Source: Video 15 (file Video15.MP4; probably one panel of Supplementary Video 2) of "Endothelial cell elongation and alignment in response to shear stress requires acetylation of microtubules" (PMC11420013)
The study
The authors culture human endothelial cells with or without laminar shear stress (20 dynes/cm2), disturb microtubules or their acetylation with drugs or CRISPR, and examine cell shape and orientation.

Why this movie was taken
It belongs to a live-imaging set used to check microtubule activity under each treatment and to choose drug doses. Cells carry EB3-GFP (green), a marker of microtubule growth that appears as moving comets. The file has no treatment label. From file order it is probably from the acetylation set (DMSO, Tubacin, which inhibits the deacetylase HDAC6, 5z-7-oxozeaenol, which inhibits TAK1, or loss of HDAC6 or aTAT1), possibly after 48 h of flow; the exact condition and endothelial type (aortic or umbilical vein) are unsure. Single panel, spinning disk confocal, denoised. The methods give one image every 2 s for 2 min, which fits the 61 frames; no clock is printed. Scale bar 20 µm.

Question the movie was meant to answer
Are EB3-GFP comets present in this cell, and where and how do they move over two minutes?

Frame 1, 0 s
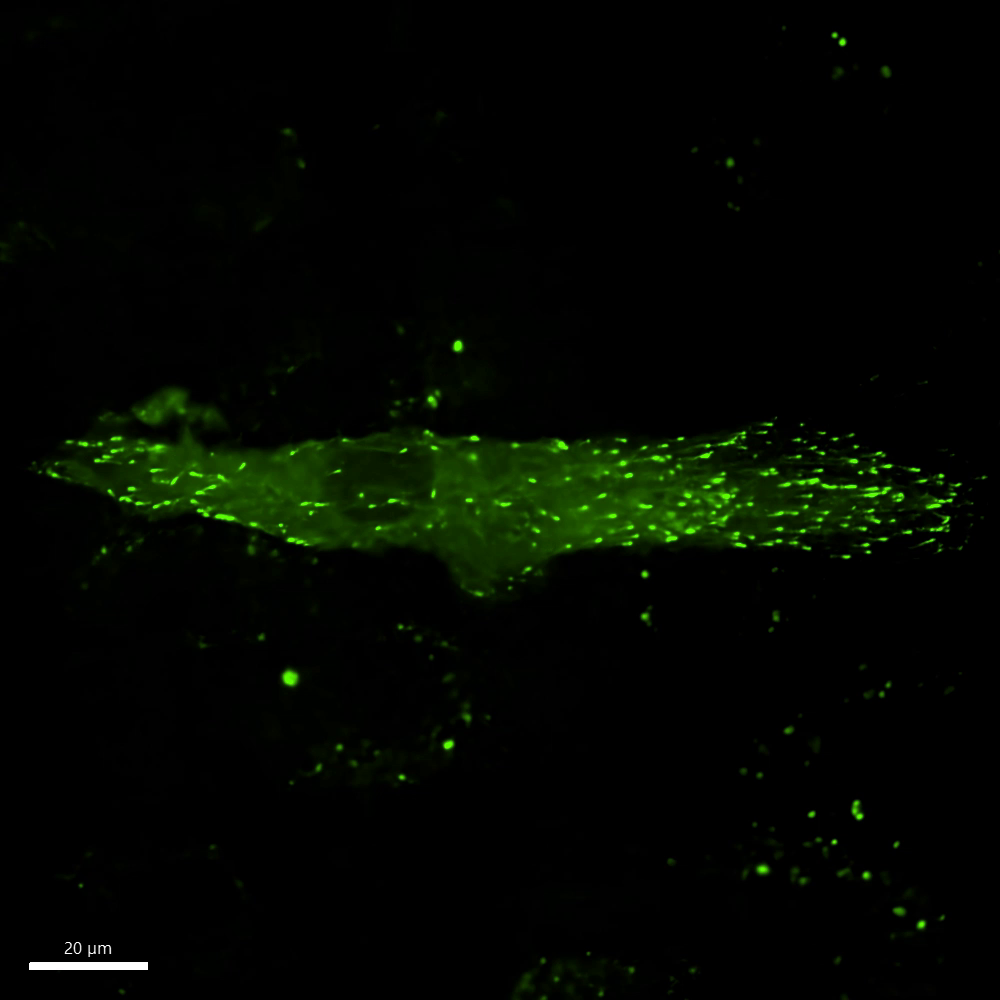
This endothelial cell is growing microtubules along its whole length. EB3 binds the freshly polymerised, GTP-like cap at a microtubule plus end and falls off as the lattice matures behind it, so each EB3-GFP comet marks a microtubule that is growing now. Paused, shrinking or stable microtubules stay unseen, and so does acetylation, which accumulates on long-lived lattice. The same cell appears in the authors' labelled panel movie as Tubacin under laminar flow, so HDAC6, which removes that acetylation, should be inhibited here; the movie asks whether plus ends still grow normally.

The cell is strongly polarised, roughly 160 µm long and about 20 µm wide, with its nucleus off-centre as an oval that largely excludes the unbound EB3-GFP filling the cytoplasm. Comets are abundant, so the treatment has not abolished growth. They are densest in the long arm, where the cytoplasmic haze fades, probably because the cell thins into a lamella. There most comets lie parallel to the cell axis, many with a bright head toward the tip and a tail trailing toward the nucleus, suggesting outward growth that later frames must confirm. Others line the lateral edges and the shorter arm. The surrounding cells show mostly rounded spots, probably vesicles or autofluorescent lysosomes rather than comets.

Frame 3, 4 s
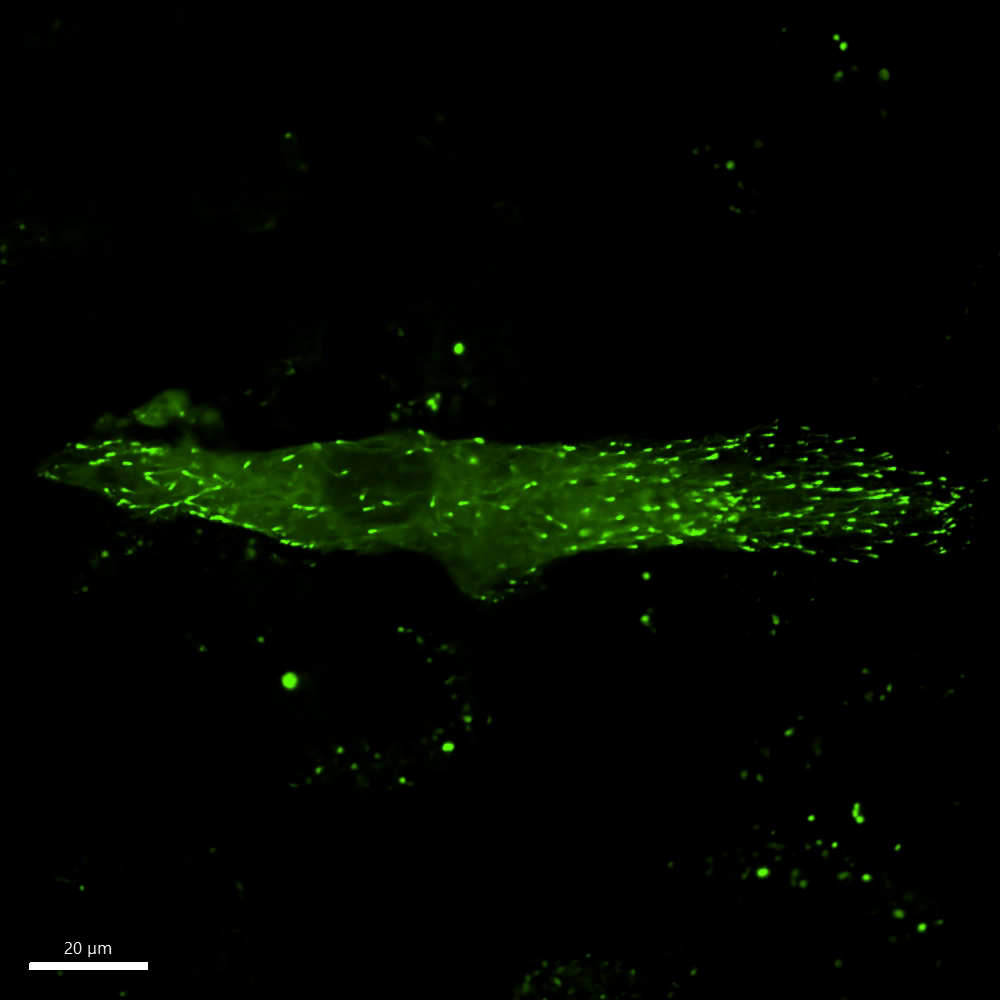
The microtubule plus ends keep growing in the same pattern, with little turnover in just four seconds. The comets remain dense and mostly parallel in the long arm, keeping their bright heads toward its tip and their faint tails toward the nucleus. A few isolated comets at the arm's margin advance outward by only a fraction of a micrometre once a small whole-field drift is subtracted. That modestly supports outward growth, though the crowding makes most comets hard to match between frames. EB comets in other cells typically move about 0.1 to 0.4 µm/s, so short steps are expected here and do not by themselves indicate slowed growth.

The short arm is less uniform: several comets run obliquely and cross, so its microtubules probably follow more mixed paths there. The long tip does not visibly extend, so growth is filling existing cell space. Most bright round spots in neighbouring cells shift only with the field, which supports vesicles or lysosomes rather than growing ends.

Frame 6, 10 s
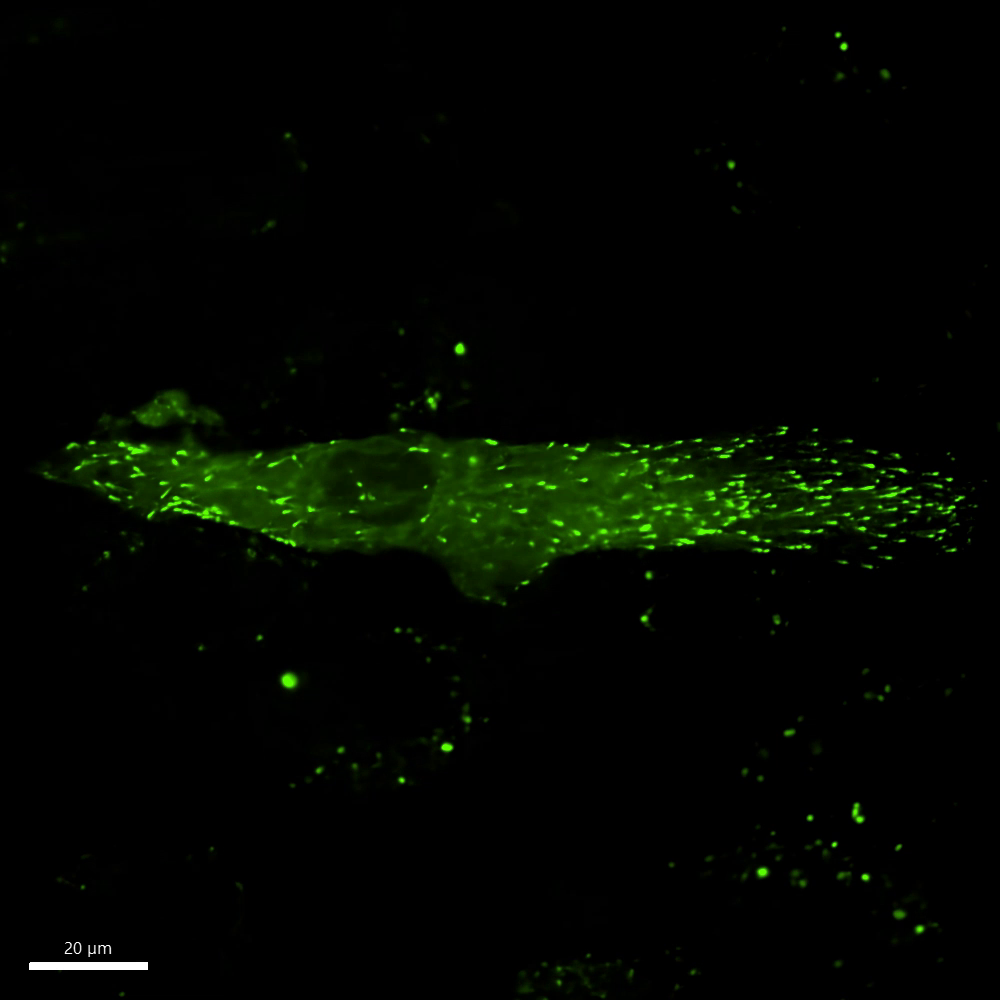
Microtubules in the long arm are now clearly growing outward, toward the cell's tip. Isolated comets along its outer margins keep their bright heads foremost and advance roughly 1.5 to 2.5 µm in six seconds, while the spots in neighbouring cells barely move. That is about 0.25 to 0.4 µm/s, within the usual EB comet range, so inhibiting HDAC6 has not grossly slowed these plus ends. The shorter steps of the first four seconds came mostly between the first two images, when the whole field also jumped, so they are probably an imaging effect and growth did not really speed up. This settles the polarity suggested earlier, at least for the comets that can be followed; in the crowded middle of the arm, matching by eye remains uncertain.

Comet density stays similar and the tip does not visibly extend, so plus ends arriving there probably pause or shrink while others start growing behind them. The side bulge still has comets along its edge, and a few others cross the nuclear region, probably passing over or beneath the nucleus. The short arm keeps its mixture of oblique and edge-following growth.

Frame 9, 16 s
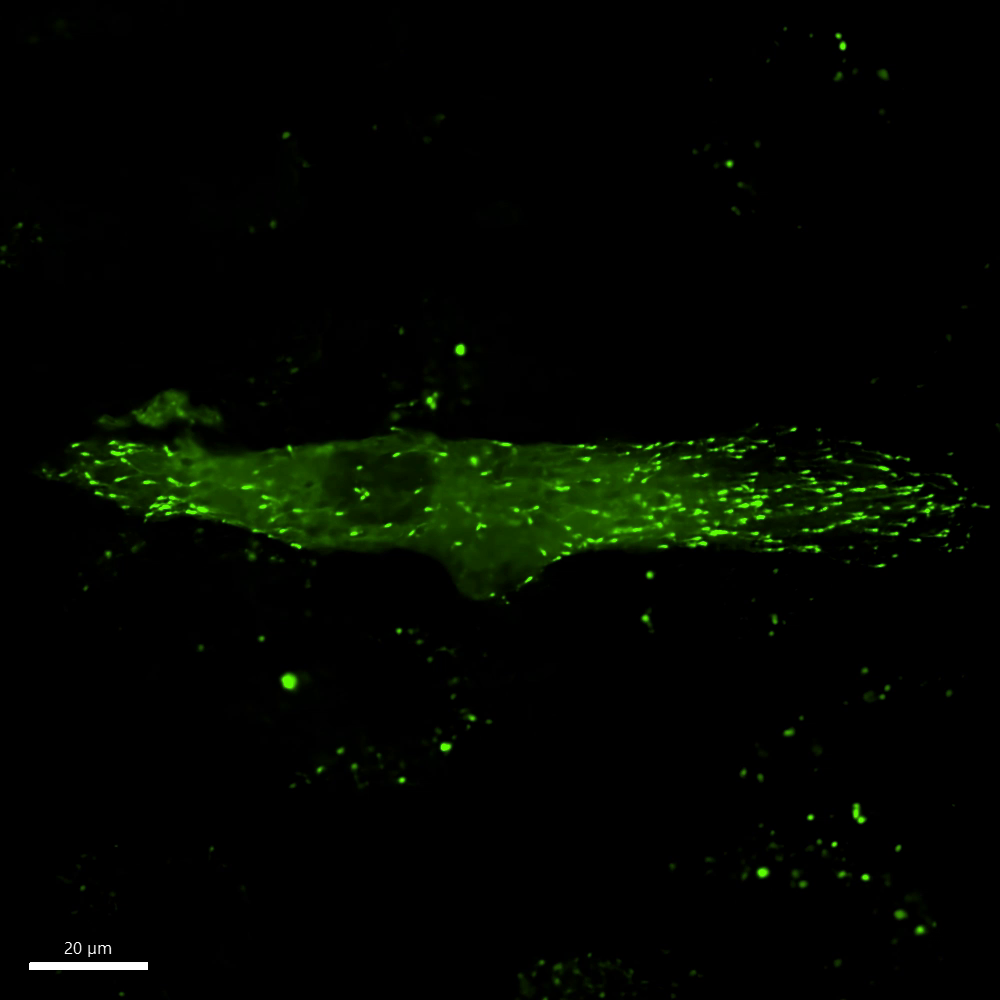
The microtubules keep elongating toward the long arm's tip, at about the same pace. Along the arm's margins, the comets that can be followed move another 1.5 to 2.5 µm outward over six seconds, again about 0.25 to 0.4 µm/s, so growth is sustained rather than a brief burst. At the far end, one plus end now lies about 2 µm beyond the outermost bright comet seen earlier. It has probably entered a thin, dim part of the tip that was already there, since without a membrane marker this does not show that the cell extended.

In the short arm, the row of comets along one lateral edge, between the nucleus and the narrow end, has thinned, while comets still crowd nearer that end. Some of these plus ends have probably moved on, and others stopped growing and lost EB3; their individual fates are unclear. Comets that can be followed in this arm move about 2 µm toward its narrow end in six seconds, near 0.3 µm/s. Two microtubule arrays are therefore growing outward, in opposite directions, from the nuclear region.

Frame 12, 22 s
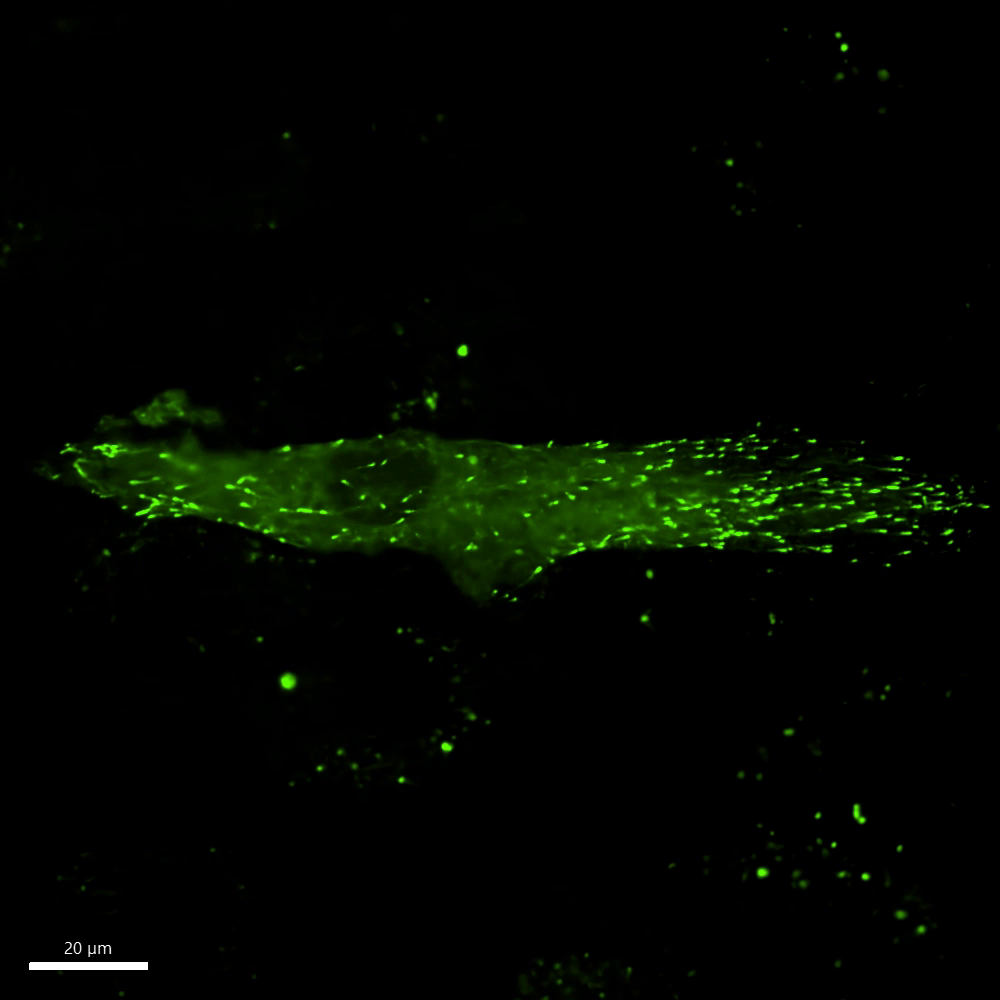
The short arm keeps growing outward: near its narrow end, comets along the edge farther from the side bulge shift about 1.5 to 2.5 µm toward the tip, though crowding leaves some matches uncertain. Two plus ends that ran one behind the other have turned across this arm, leaving a single curved EB3 trace that reaches from the bulge-side edge toward the opposite edge. The trace lies several micrometres behind the outermost EB3 spots, so these microtubules turned before reaching the very tip, probably along the limit of the thicker cytoplasm or along an existing microtubule.

The side bulge does not follow the same rule. One comet along its flank climbs about 2.4 µm toward the long arm, near 0.4 µm/s, so this microtubule is following the cell outline rather than probing the bulge's end.

The long arm still grows outward at its earlier pace overall, but a comet at the extreme tip and two at the lateral margin stay nearly in place. These may be plus ends slowing at the boundary, or new arrivals replacing earlier ones, consistent with growth being limited by the cell's edge.

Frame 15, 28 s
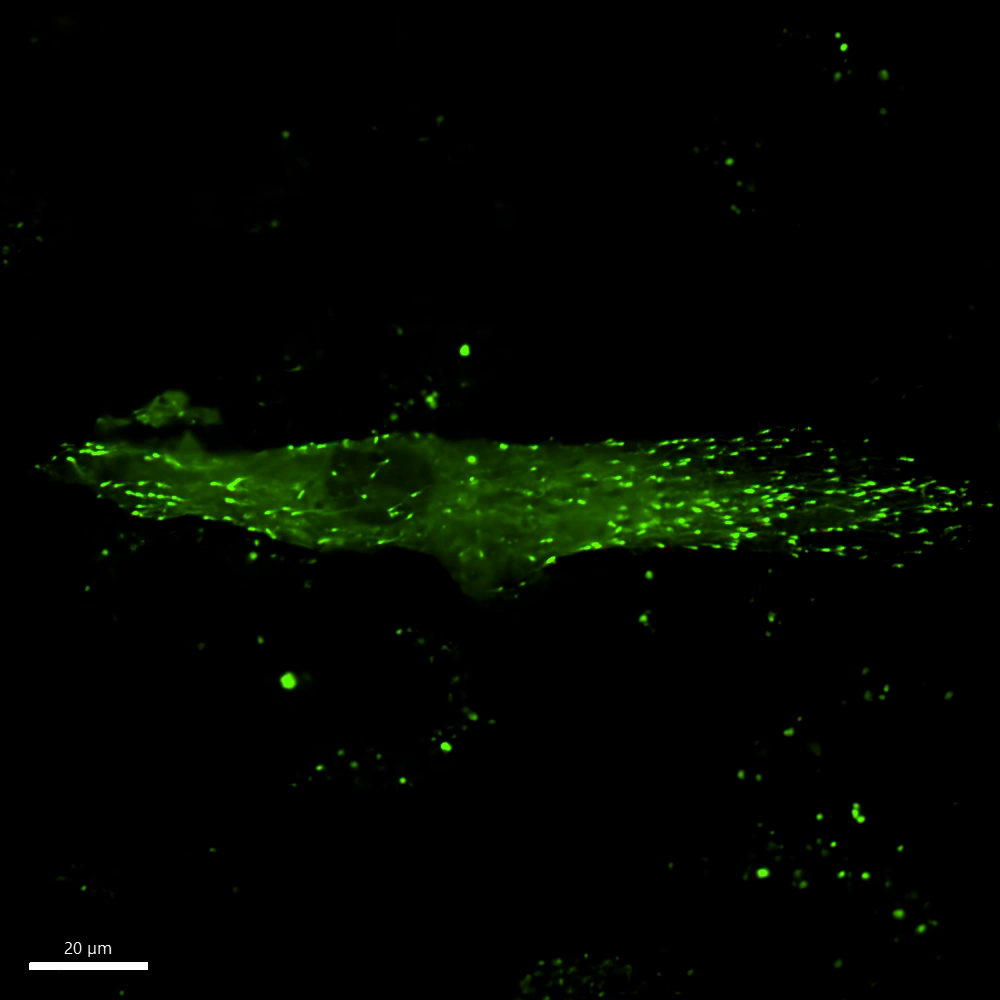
Plus ends in the long arm keep growing outward at an unchanged pace: the margin comets that can be followed advance about 1.7 to 2.2 µm in six seconds, roughly 0.3 to 0.4 µm/s. The outermost bright comet at the extreme tip gains at most about 1 µm, which strengthens the idea that plus ends slow where the cell ends, although replacement by new arrivals is still possible.

The comet on the bulge's flank moves another 2.5 to 3 µm and now reaches the base of the long arm, so this microtubule is turning along the cell outline to join the axial array.

In the short arm, the curved EB3 trace has shortened to its bright head, which has reached the edge opposite the bulge and lies among the comets already growing there. Its tail has faded as the newly built lattice aged behind the growing end, so this microtubule crossed the arm and kept its EB3 cap. Comets remain plentiful behind that tip.

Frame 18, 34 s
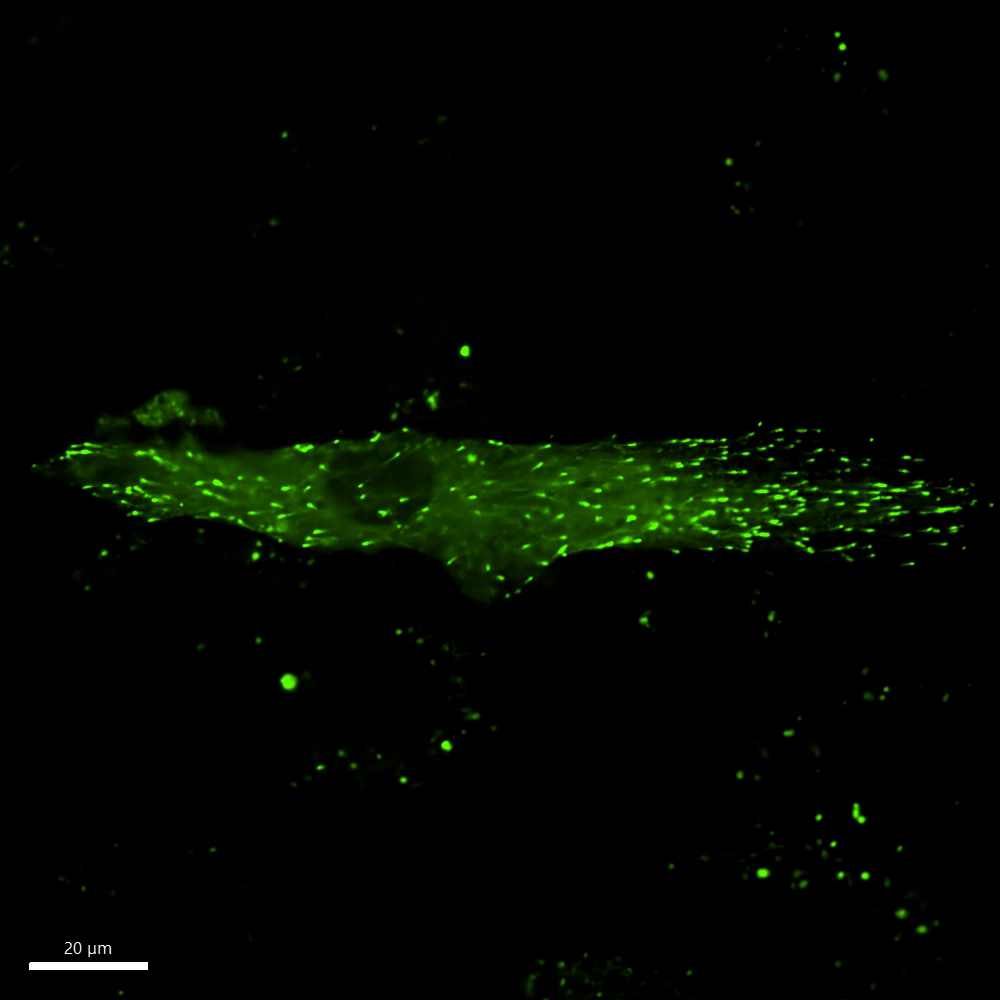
Microtubules crossing the nuclear region are growing in both directions. One oblique comet over or under the nucleus advances 2 to 3 µm toward the short arm with a faint tail pointing back toward the long-arm side, and a second goes the same way. A third starts on the same oblique line but grows about 2 µm the opposite way, toward the edge opposite the bulge. At least some microtubules feeding the short arm therefore come from beyond the nucleus, probably from a centrosome or Golgi organising region there, which this marker does not show, while plus ends of mixed polarity share the space around the nucleus.

The short arm's tip is being resupplied. Along the edge opposite the bulge, comets that lay just behind the tip move about 2 µm into it, so that end keeps receiving growing microtubules.

On the bulge's flank, a second comet follows the first by roughly 2 to 2.5 µm, so that contour is a repeated route, perhaps guided by the cortex or by existing microtubules.

The long arm keeps its outward growth near 0.3 µm/s, while its outermost bright comet again barely advances.

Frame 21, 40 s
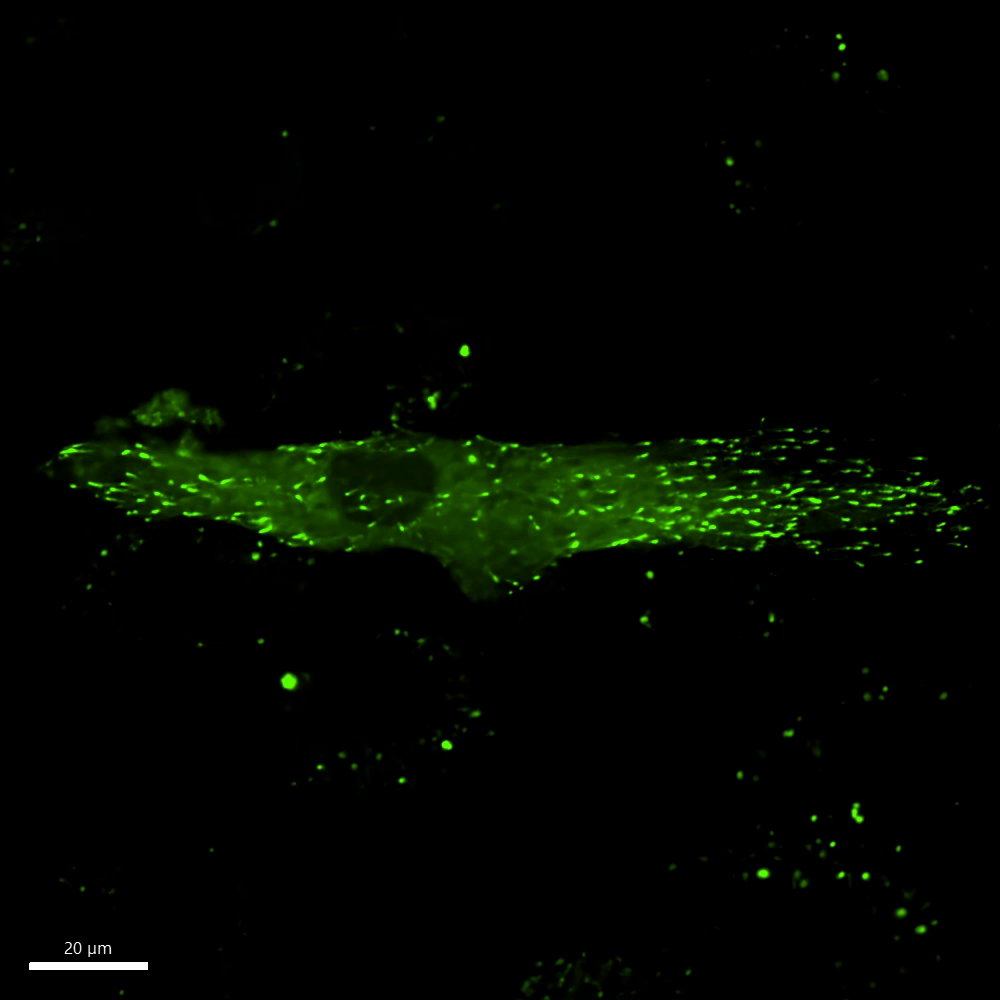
The plus ends still grow outward in both arms, and some are now failing individually near the cell edge. In the long arm, followable margin comets advance about 1.7 to 2.5 µm in six seconds, roughly 0.3 to 0.4 µm/s. One isolated comet at that arm's outer margin barely moves, then disappears, probably because its microtubule paused or began shrinking and lost its EB3 cap, though leaving focus is possible. Not every end near the boundary is slow, however: on the bulge's side of the arm, a plus end pointing obliquely at the lateral edge still gains about 2 µm.

At the short arm's tip, new arrivals trace a curved path along the margin while the faint spots beyond them fade, so plus ends there probably are being steered by the cell edge. Over or under the nucleus, the oblique streak is gone, but other comets shift toward the short arm. Comets still follow the bulge's flank into the long arm. Overall comet abundance is steady, so new growth roughly balances these losses.

